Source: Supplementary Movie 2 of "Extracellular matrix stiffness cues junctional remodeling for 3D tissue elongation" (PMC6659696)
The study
The authors image whole Drosophila egg chambers (follicles), in which an epithelium surrounds a lumen, and measure cell division, shape, arrangement and orientation while the organ changes shape.

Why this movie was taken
It is part of the analysis of cell division orientation. A follicle expressing Jupiter-GFP (gray), a microtubule-binding protein used to mark mitotic spindles and midbodies, was live-imaged ex vivo; the methods give light-sheet microscopy for this assay. No mutation or treatment is stated for this movie. The assay covered stages 3 to 6; the exact stage here is not stated. ImSAnE software detected the curved epithelial surface and unrolled it into a flat cylinder projection, so sizes and shapes are distorted in places, especially near the poles. Which image axis is anterior-posterior is not labelled. Single panel, 21 frames, printed clock 0 to 60 min (about 3 min per frame if evenly spaced). No scale bar.

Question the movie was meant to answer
How are mitotic spindles and midbodies oriented within the plane of the epithelium, and does the orientation of a given division change with time?

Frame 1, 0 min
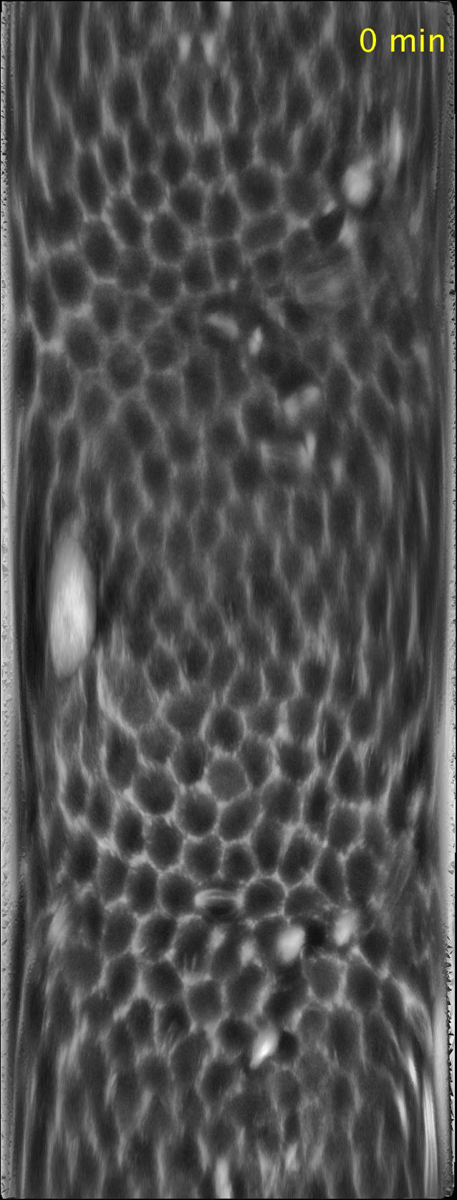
The follicular epithelium is a single layer of somatic cells wrapped around the germline, the nurse cells and oocyte. From other work, its cells divide until about stage 6, when Notch signalling switches them to endocycles. Until then, division adds cells to a sheet that must stay closed as the germline grows. The spindle normally lies within the plane of the sheet, keeping both daughters in the layer, but its in-plane angle decides where they sit relative to the organ's axis. The experiment asks whether that angle is biased, and whether it holds from spindle to midbody.

At this moment most cells are in interphase: Jupiter-GFP marks microtubules packed around the cell periphery, while nuclei exclude it and appear dark. One rounded cell in a well-resolved patch has a paler, more even interior, perhaps because its nuclear envelope has broken down. Nearby, paired bright arcs form a narrow lens, plausibly a spindle. Just below it, two separate microtubule foci flank a cell, as expected of centrosomal asters before spindle assembly. The axis is unlabelled, but structures continue from one short end of the projection to the other and cells stretch lengthwise near the long sides, where the poles should lie. The circumference therefore runs lengthwise, and the lens lies nearly anterior-posterior.

Other compact bright bodies could be mitotic microtubules, midbodies or dying cells. The very large bright body near one pole is probably enlarged by the unrolling.

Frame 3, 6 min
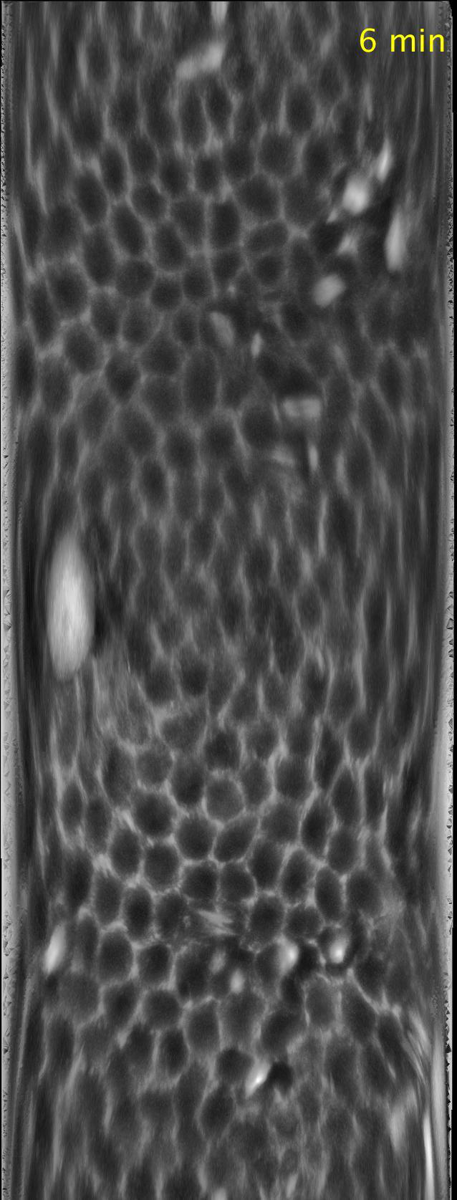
One follicle cell is probably passing from anaphase into telophase. The lens in the well-resolved patch lengthens by about a fifth and fades by 3 min, then by 6 min becomes a short sheaf of straight fibres. This fits spindle poles moving apart while antiparallel microtubules bundle between the separating chromosomes into a central spindle, the precursor of the midbody. Lengthening followed by shortening argues against spindle assembly, though no furrow is resolved. The sheaf lies more obliquely than the lens did, so this division's axis may be turning within the sheet. In the cell below, the two probable asters stay separate, and the line between them swings from about 24° to nearly 50° off the anterior-posterior axis.

In the upper epithelium, a diffuse fibrous array condenses within 3 min into a compact body, probably another central spindle compacting. Near the top edge two separate foci give way to one oblique body that becomes two-lobed, as expected of asters joining into a spindle. A nearby bar rocks from about 35° one way to 28° the other, then lies nearly anterior-posterior by 6 min, so its spindle angle is unsettled too.

The pale rounded cell still has no spindle after 6 min, which weakens the earlier suggestion that its envelope had already broken down. The very large body barely changes, so its identity remains open.

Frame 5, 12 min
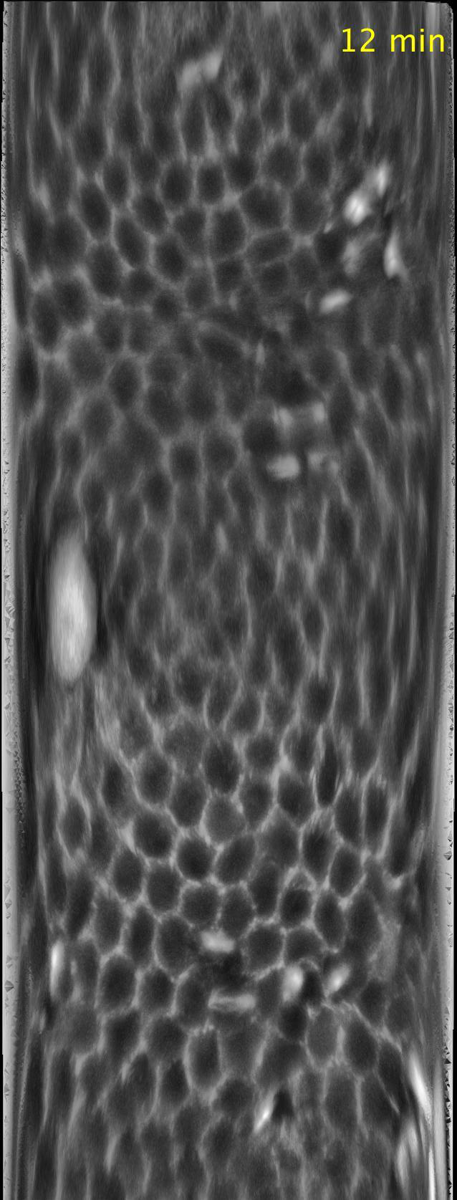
A follicle cell is probably building its spindle and turning it within the sheet. At 6 min, just below the fibre sheaf, the two probable asters lie obliquely. By 9 min they join into one body with brighter ends, and by 12 min it is a longer bar. Its axis swings roughly 45°, ending almost along the anterior-posterior axis, so this division's orientation was not fixed at the start. In other epithelia, cortical dynein recruited by Mud, often with Pins, pulls on astral microtubules to turn spindles, and similar forces may act here.

The sheaf above condenses by 9 min into a thick body that then holds its angle fairly steadily. Coming after a lengthening lens, this is best read as the central spindle compacting as cytokinesis begins, although no furrow is resolved.

Two upper cells probably enter anaphase. In one, a two-lobed bar that lay nearly anterior-posterior resolves by 12 min into two bright regions, and its overall span grows by about 70%, as half-spindles moving apart would produce. In its neighbour, a compact oblique array opens by 12 min into faint, longer fibres around a dark centre. These fibres lie about 30° nearer the anterior-posterior axis than the array did, so that spindle may have turned as it elongated.

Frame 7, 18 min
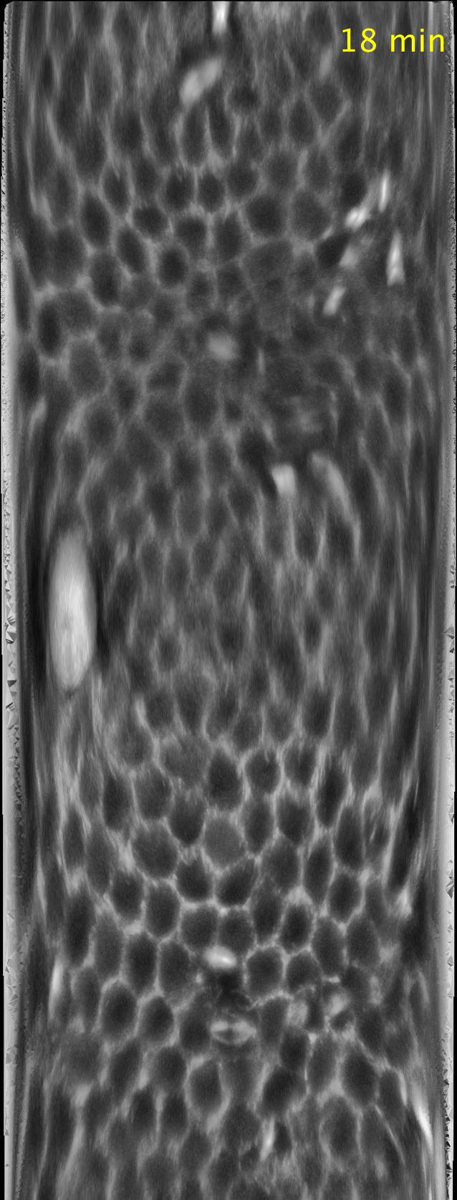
A follicle cell now holds a clear bipolar microtubule array whose axis is probably settling. The bar that swung earlier opens by 15 min into a lens and is wider by 18 min, with two arcs meeting at pointed ends around a darker middle. Its length barely changes, so this is probably a spindle spreading around chromosomes that exclude Jupiter-GFP rather than an anaphase spindle. It tilts by perhaps 20° at 15 min, then swings back, which looks like rocking rather than another sustained turn.

The neighbouring central spindle becomes brighter and more compact with little net turning, as expected when a closing furrow gathers its microtubules.

In the upper epithelium, the two separated half-spindles fade into faint fibres, consistent with late anaphase. The oblique fibres beside them also fade by 15 min, then recondense by 18 min into a diffuse patch, probably an early central spindle. Another compact bundle, condensed since 3 min, turns about 30° more steeply between 15 and 18 min, so a late-division bundle can also change its angle.

Two bodies flanking a dark area in the lower patch fade, suggesting microtubule disassembly or movement out of the imaged surface. The pale rounded cell still lacks a spindle.

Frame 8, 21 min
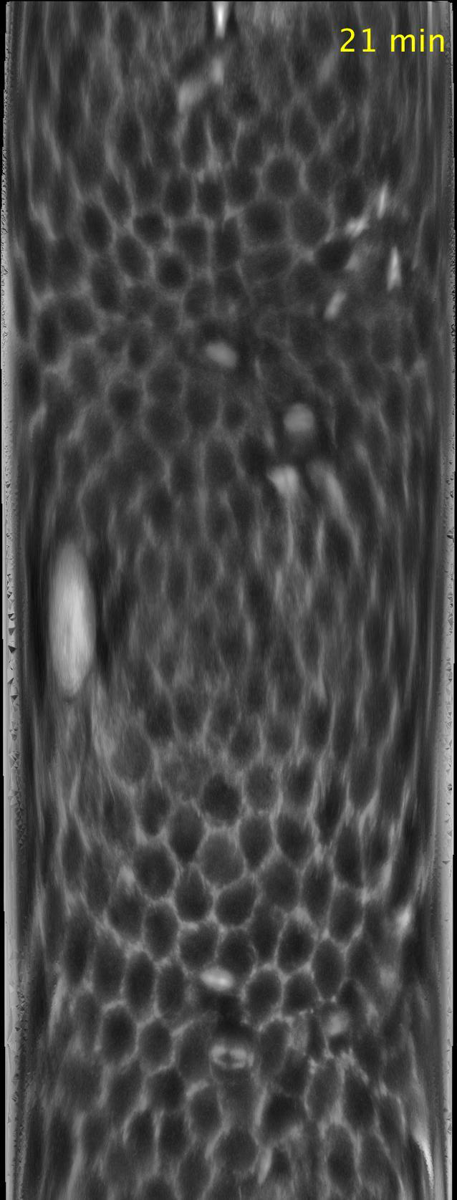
The better-resolved follicle cell now holds its microtubule array at a nearly constant angle, as expected of a spindle that has stopped turning. The lens keeps its length but becomes blunter, with brighter lobes towards both ends around a dark centre. These are plausibly half-spindles flanking chromosomes that exclude Jupiter-GFP, and the lack of lengthening argues against anaphase. Its displacement is not its own movement within the sheet: cells throughout the resolved epithelium shift the same way around the circumference, as they have from the start, faster in this patch than above. That fits the collective migration that rotates egg chambers at these stages (PMC11829772), although rolling of the whole sample is not excluded.

The neighbouring central spindle keeps its length and slight tilt, still without a resolved furrow.

In the upper epithelium, a round, bright body appears within 3 min at the faint fibres left where half-spindles separated at 12 min. It is therefore probably that cell's central spindle condensing. The diffuse patch nearby sharpens into an oblique bar along the axis of its earlier anaphase fibres, so that division has held its angle. Near the top edge the two-lobed spindle splits into separate parts, probably as anaphase begins.

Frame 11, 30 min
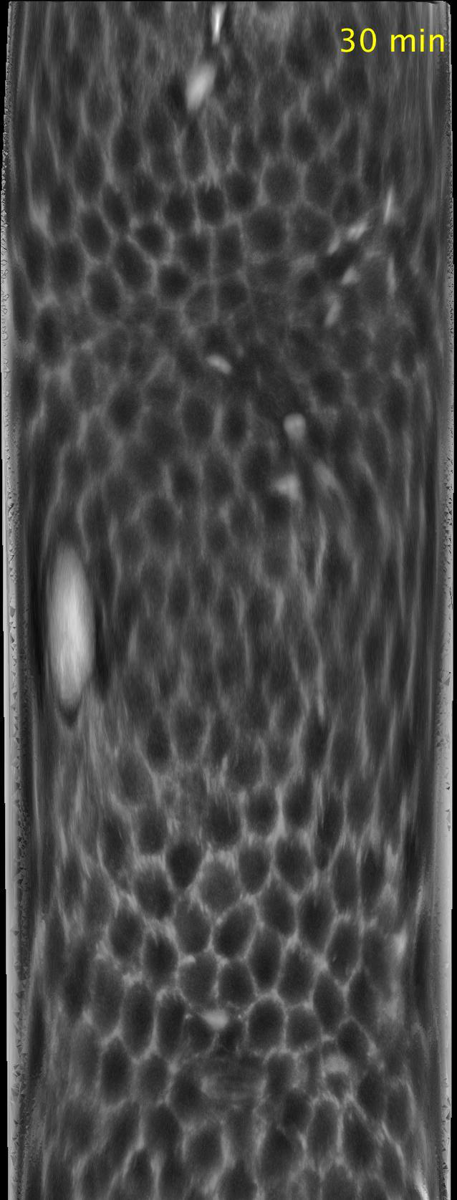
The lower follicle cell is probably passing through anaphase, with its division axis holding. Its lens shows two lobes at 24 min without lengthening, then the lobes separate and the array grows by more than a third by 27 min, and by 30 min it is a faint, longer sheaf. This fits half-spindles moving apart and interpolar microtubules bundling into a central spindle. The sheaf stays within about 15° of the settled lens's axis and nearly anterior-posterior, so after the early swing this cell shows little further turning.

The neighbour began the same lens-to-sheaf sequence roughly 25 min earlier. Its compact body narrows and shows two bright halves, then sits beside a newly resolved boundary between two dark compartments, plausibly daughter cells. This supports a midbody, formed as the furrow squeezes the central spindle.

Near the top edge, the separated spindle becomes two long faint fibre bundles by 24 min, then a compact body by 27 min, lying somewhat more steeply. This is the same passage from anaphase to central spindle, completed within about 6 min. Another upper cell's steep lens fades to faint curved fibres by 27-30 min, probably its own anaphase. The upper round body shrinks as expected of an ageing central spindle. The pale cell still forms no spindle.

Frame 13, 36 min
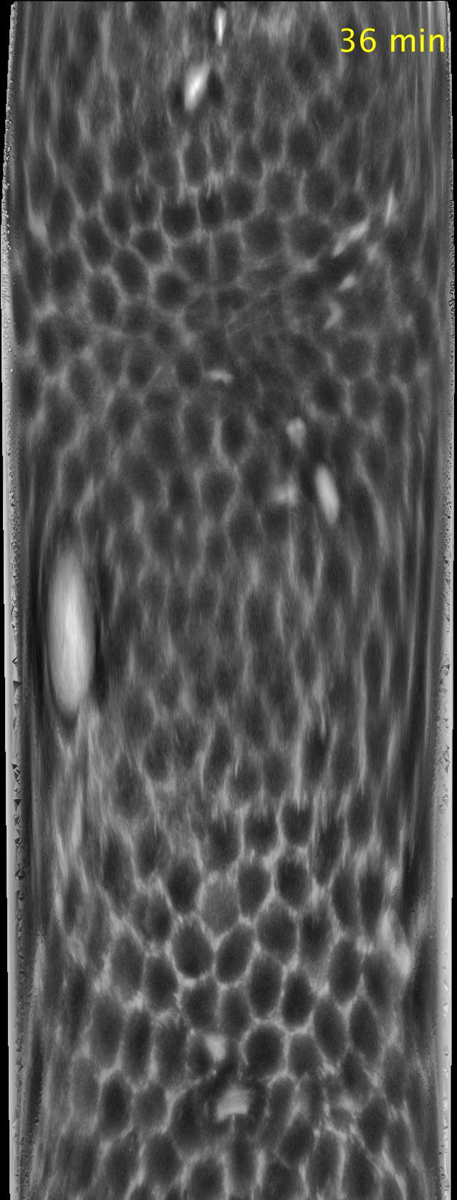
The lower follicle cell is probably in telophase, squeezing its central spindle towards a midbody. Its broad, faint sheaf becomes brighter and shorter by 33 min and a compact body by 36 min, repeating its neighbour's sequence. The bundle lies about 20° from the anaphase sheaf at 33 min and becomes an asymmetric block by 36 min. The spindle axis thus held through anaphase, but the telophase bundle has begun to depart from it as the furrow presumably closes, although no furrow is clearly resolved.

The neighbour's probable midbody turns from a flat bar into a wedge between two dark compartments. Its changing outline may reflect daughters and adjoining cells rearranging around the bridge, so a late midbody's shape may be a poorer guide to spindle angle.

In the upper epithelium, the faint fibres left by the steep lens give way by 33 min to a bright body that narrows and steepens by 36 min, best explained as central-spindle compaction. The body near the top edge also narrows between dark compartments, while a body beside the new one fades, perhaps as midbody microtubules disassemble. The pale cell still lacks a spindle.

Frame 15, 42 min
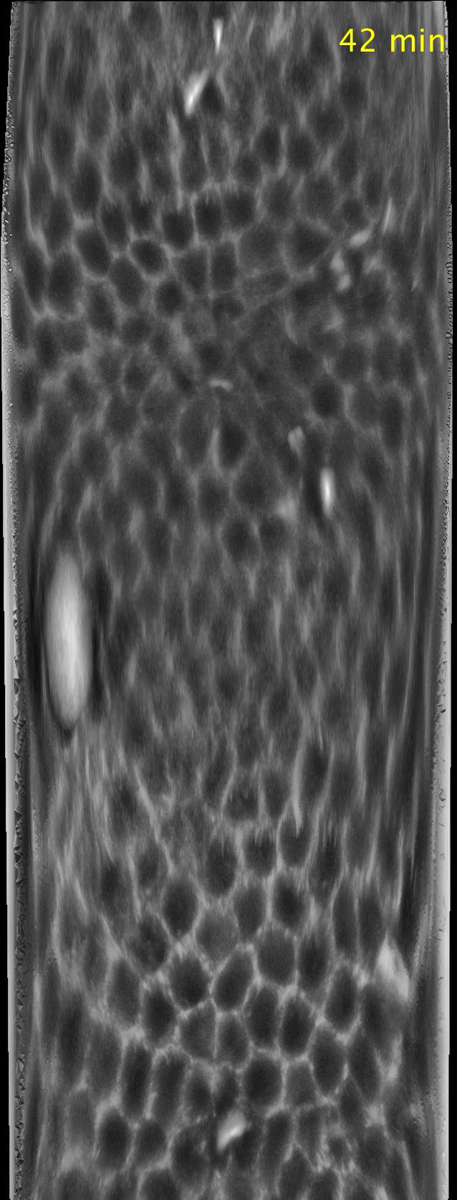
Several follicle cells are probably finishing cytokinesis, at different points along the same path, while others start mitosis. The neighbour's probable midbody shrinks by 39 min and is only a faint patch by 42 min, where two dark compartments remain side by side. Its microtubules are probably disassembling after the furrow has closed, although the bridge could also be leaving the imaged layer, and the loss does not prove that the daughters have separated.

The lower cell's compact bundle becomes a wedge by 39 min, then a narrower bar by 42 min, tilted about 45° from the anaphase axis. It thus follows its neighbour through a wedge stage. Daughters and adjoining cells rearranging around the bridge could account for the growing tilt.

In the upper epithelium, the bright bundle narrows and steepens further, consistent with continued compaction. In a cell farther up, two foci stacked steeply around the circumference are visible by 42 min, probably asters of a new spindle. Near the lower side edge, a bipolar array forms a long oblique lens at 39 min and a thicker one by 42 min, although stretching near the pole exaggerates its steepness. The pale cell still builds no spindle, so mitotic entry looks increasingly unlikely.

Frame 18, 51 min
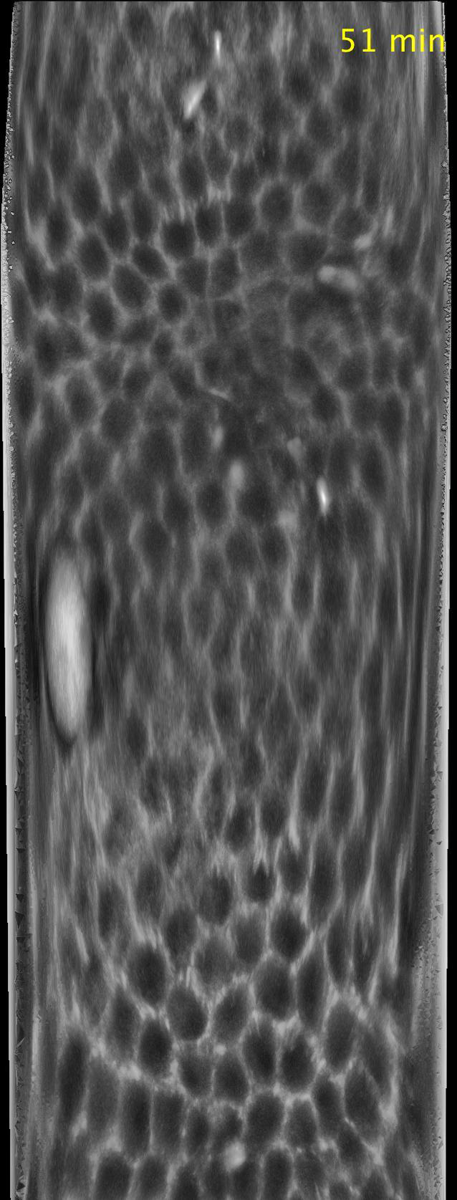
The lower follicle cell is probably reaching the end of cytokinesis, while a cell in the upper epithelium is reorienting a bipolar microtubule array. The lower bundle flattens by 45 min, rounds up by 48 min and is small and fainter by 51 min, as its neighbour's did about 9 min earlier, although it is also nearing the poorly resolved end of the projection. Once it is nearly round, this probable midbody no longer reports a division axis well, so spindle and midbody angles may differ partly for that reason.

In the upper cell, the two foci that lay about 70° from the anterior-posterior axis become brighter lobes and swing to within about 20° of it by 51 min. Their spacing hardly changes, as expected of a spindle turning rather than of separating anaphase half-spindles. This resembles the lower cell's early swing. In another movie of this study, a control stage 6 spindle likewise turns from around the circumference to anterior-posterior before it divides.

Near the lower side edge, the bipolar array separates into two bright lobes at 45 min, then becomes faint spread fibres by 48-51 min. This fits anaphase and early central-spindle bundling rather than disassembly or loss from the imaged surface.

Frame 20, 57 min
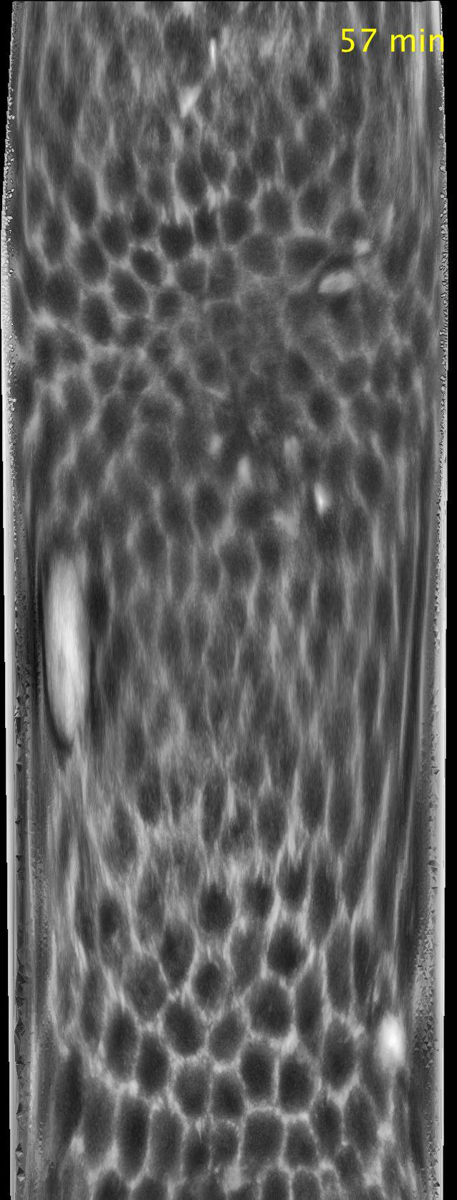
A cell in the upper epithelium is probably still turning its spindle within the sheet. Its two-lobed array, within about 20° of the anterior-posterior axis at 51 min, levels by 54 min and by 57 min tilts the opposite way, about 30-40° in all, closing into a compact lens. This continues the earlier swing with little lengthening, which favours a rotating spindle, although distortion makes the angle approximate.

The bright, steep bundle below shortens, and the oblique one near the top edge becomes a fainter wedge, as expected of ageing midbodies. The small remnant near the lower end fades almost into the surrounding microtubules, consistent with late midbody disassembly.

Near the lower side edge, the cell whose half-spindles separated and spread into fibres now gathers a bright compact body by 54 min, which brightens by 57 min. This repeats the order seen in other divisions, so it is probably a central spindle compacting. The pale cell in the lower patch regains a dark, nucleus-like centre by 54 min without ever building a spindle, so imaging depth probably explains its appearance better than mitotic entry.

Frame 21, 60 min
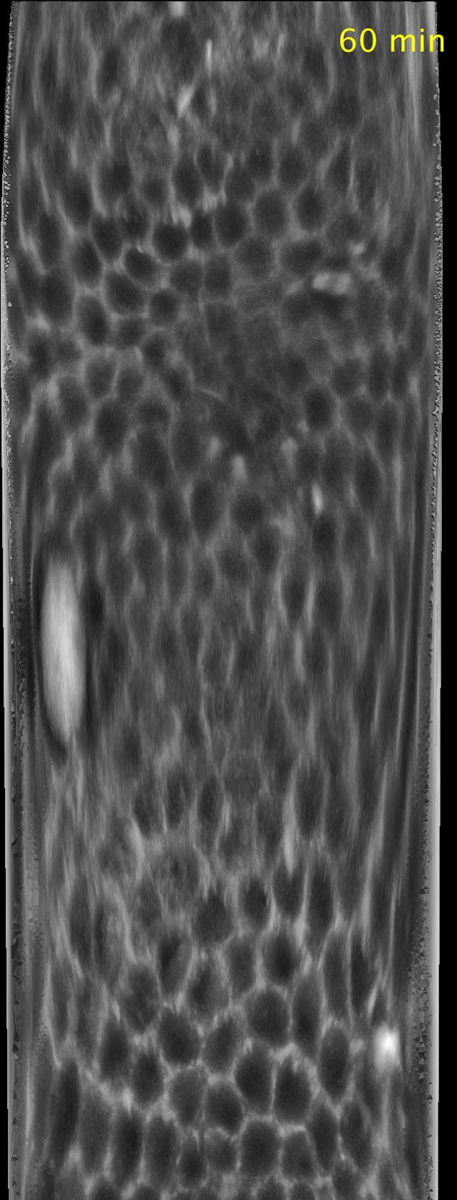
The upper follicle cell's microtubule array is probably rocking rather than turning steadily. Its compact, tilted lens becomes a flatter, blunter bar with two fainter lobes by 60 min, so the tilt at 57 min partly reverses. This qualifies my reading of a continuing rotation. The lower cell's spindle also swung back before settling, as expected if opposing cortical pulls have not yet balanced. The blunting could instead mark half-spindles starting to separate, and the movie ends before telling these apart.

The steep bundle below thins and dims, and the small bodies near it fade, continuing probable midbody ageing.

The bright body near the lower side edge stays intense but becomes shorter and rounder, moving broadly with neighbouring cells. It shows no resolved poles and follows anaphase-like separation in the same place, so a compacting central spindle remains the best reading.

Across the hour, division angle looks most changeable early in spindle formation and again late, as midbodies are reshaped.

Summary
The follicular epithelium grows by dividing within a closed sheet, so each spindle's in-plane angle sets where the daughters first lie. Most cells stay in interphase, with Jupiter-GFP-marked microtubules around dark nuclei, while a few divide. In the best-resolved cell, two probable asters (0-6 min) join and swing about 45° by 12 min, then form a lens-shaped spindle that rocks and settles by 21 min. Its probable half-spindles separate at 24-27 min. A faint central-spindle sheaf (30 min) compacts by 36 min into a probable midbody, which changes shape and fades by 51-57 min. A neighbour passes through the same stages earlier: lens at 0 min, sheaf at 6, compact body from 9, faint by 42. Upper cells repeat the order, separating at 12 or 21 min and compacting by 18-27 min, as does a cell near a pole (45 to 54 min). Another upper spindle swings and rocks from 42 to 60 min. Meanwhile the resolved sheet moves one way around the circumference, by roughly 18° to 85° in the hour depending on place. This is consistent with follicle rotation, though rolling of the sample is not excluded. Furrows and chromosomes are not clearly resolved, so I infer stages from microtubule order.

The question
Partly. The short ends of the projection join at the start, so the circumference runs lengthwise and anterior-posterior lies across it. The two best-resolved lower divisions, where cells are little stretched, enter anaphase nearly anterior-posterior, and one upper division separates within about 10° of that axis. Others appear 30-60° off it, but the steepest lie where cells are stretched two- to threefold around the circumference, which exaggerates steepness. The sample leans anterior-posterior but is too small to establish a tissue-wide bias. Orientation can change within one division. The lower spindle turns about 45° at 6-12 min, rocks at 15-18, then approximately keeps its axis from 18 to 30. Its bundle tilts by 33 min and reaches about 45° by 42 min, then rounds up. An upper spindle swings from about 70° off the anterior-posterior axis at 42 min to nearly along it by 54 min, then rocks. Spindle and midbody angles therefore need not match, although late shape changes may not be true turning of the division axis.

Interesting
1. Neighbouring divisions follow one another. Two nearby lower cells enter anaphase roughly 25 min apart along similar axes, and several late divisions cluster in the upper epithelium. They could be related cells, since follicle cells are known to share ring canals after incomplete cytokinesis, or simply chance neighbours. Low confidence. Clonal labelling with a ring-canal marker, and a test for mitotic clustering, would tell.

2. Spindles rock before settling. Angles partly reverse in the lower cell (15-18 min) and in upper ones (0-6 and 57-60 min), perhaps from unbalanced cortical pulling. In the wing disc, spindle angles measured relative to the tissue plane also vary widely before anaphase and do not reliably predict division orientation (PMC4958339). Moderate confidence in the rocking, low in its cause. Three-dimensional pole tracking, with Mud or Pins depletion, could test it.

3. Late bundles change shape as they fade, becoming wedges in both lower cells (33-51 min), one of which then rounds, whereas one upper midbody stays a thin bar at nearly the same angle from 24 min to the end. Rearranging daughters and neighbours may deform or displace the bridge. Moderate confidence in the shape change, low in its cause. Imaging membrane, myosin and a midbody-ring marker together, with local junction ablation, could separate tissue forces from microtubule disassembly or depth changes.

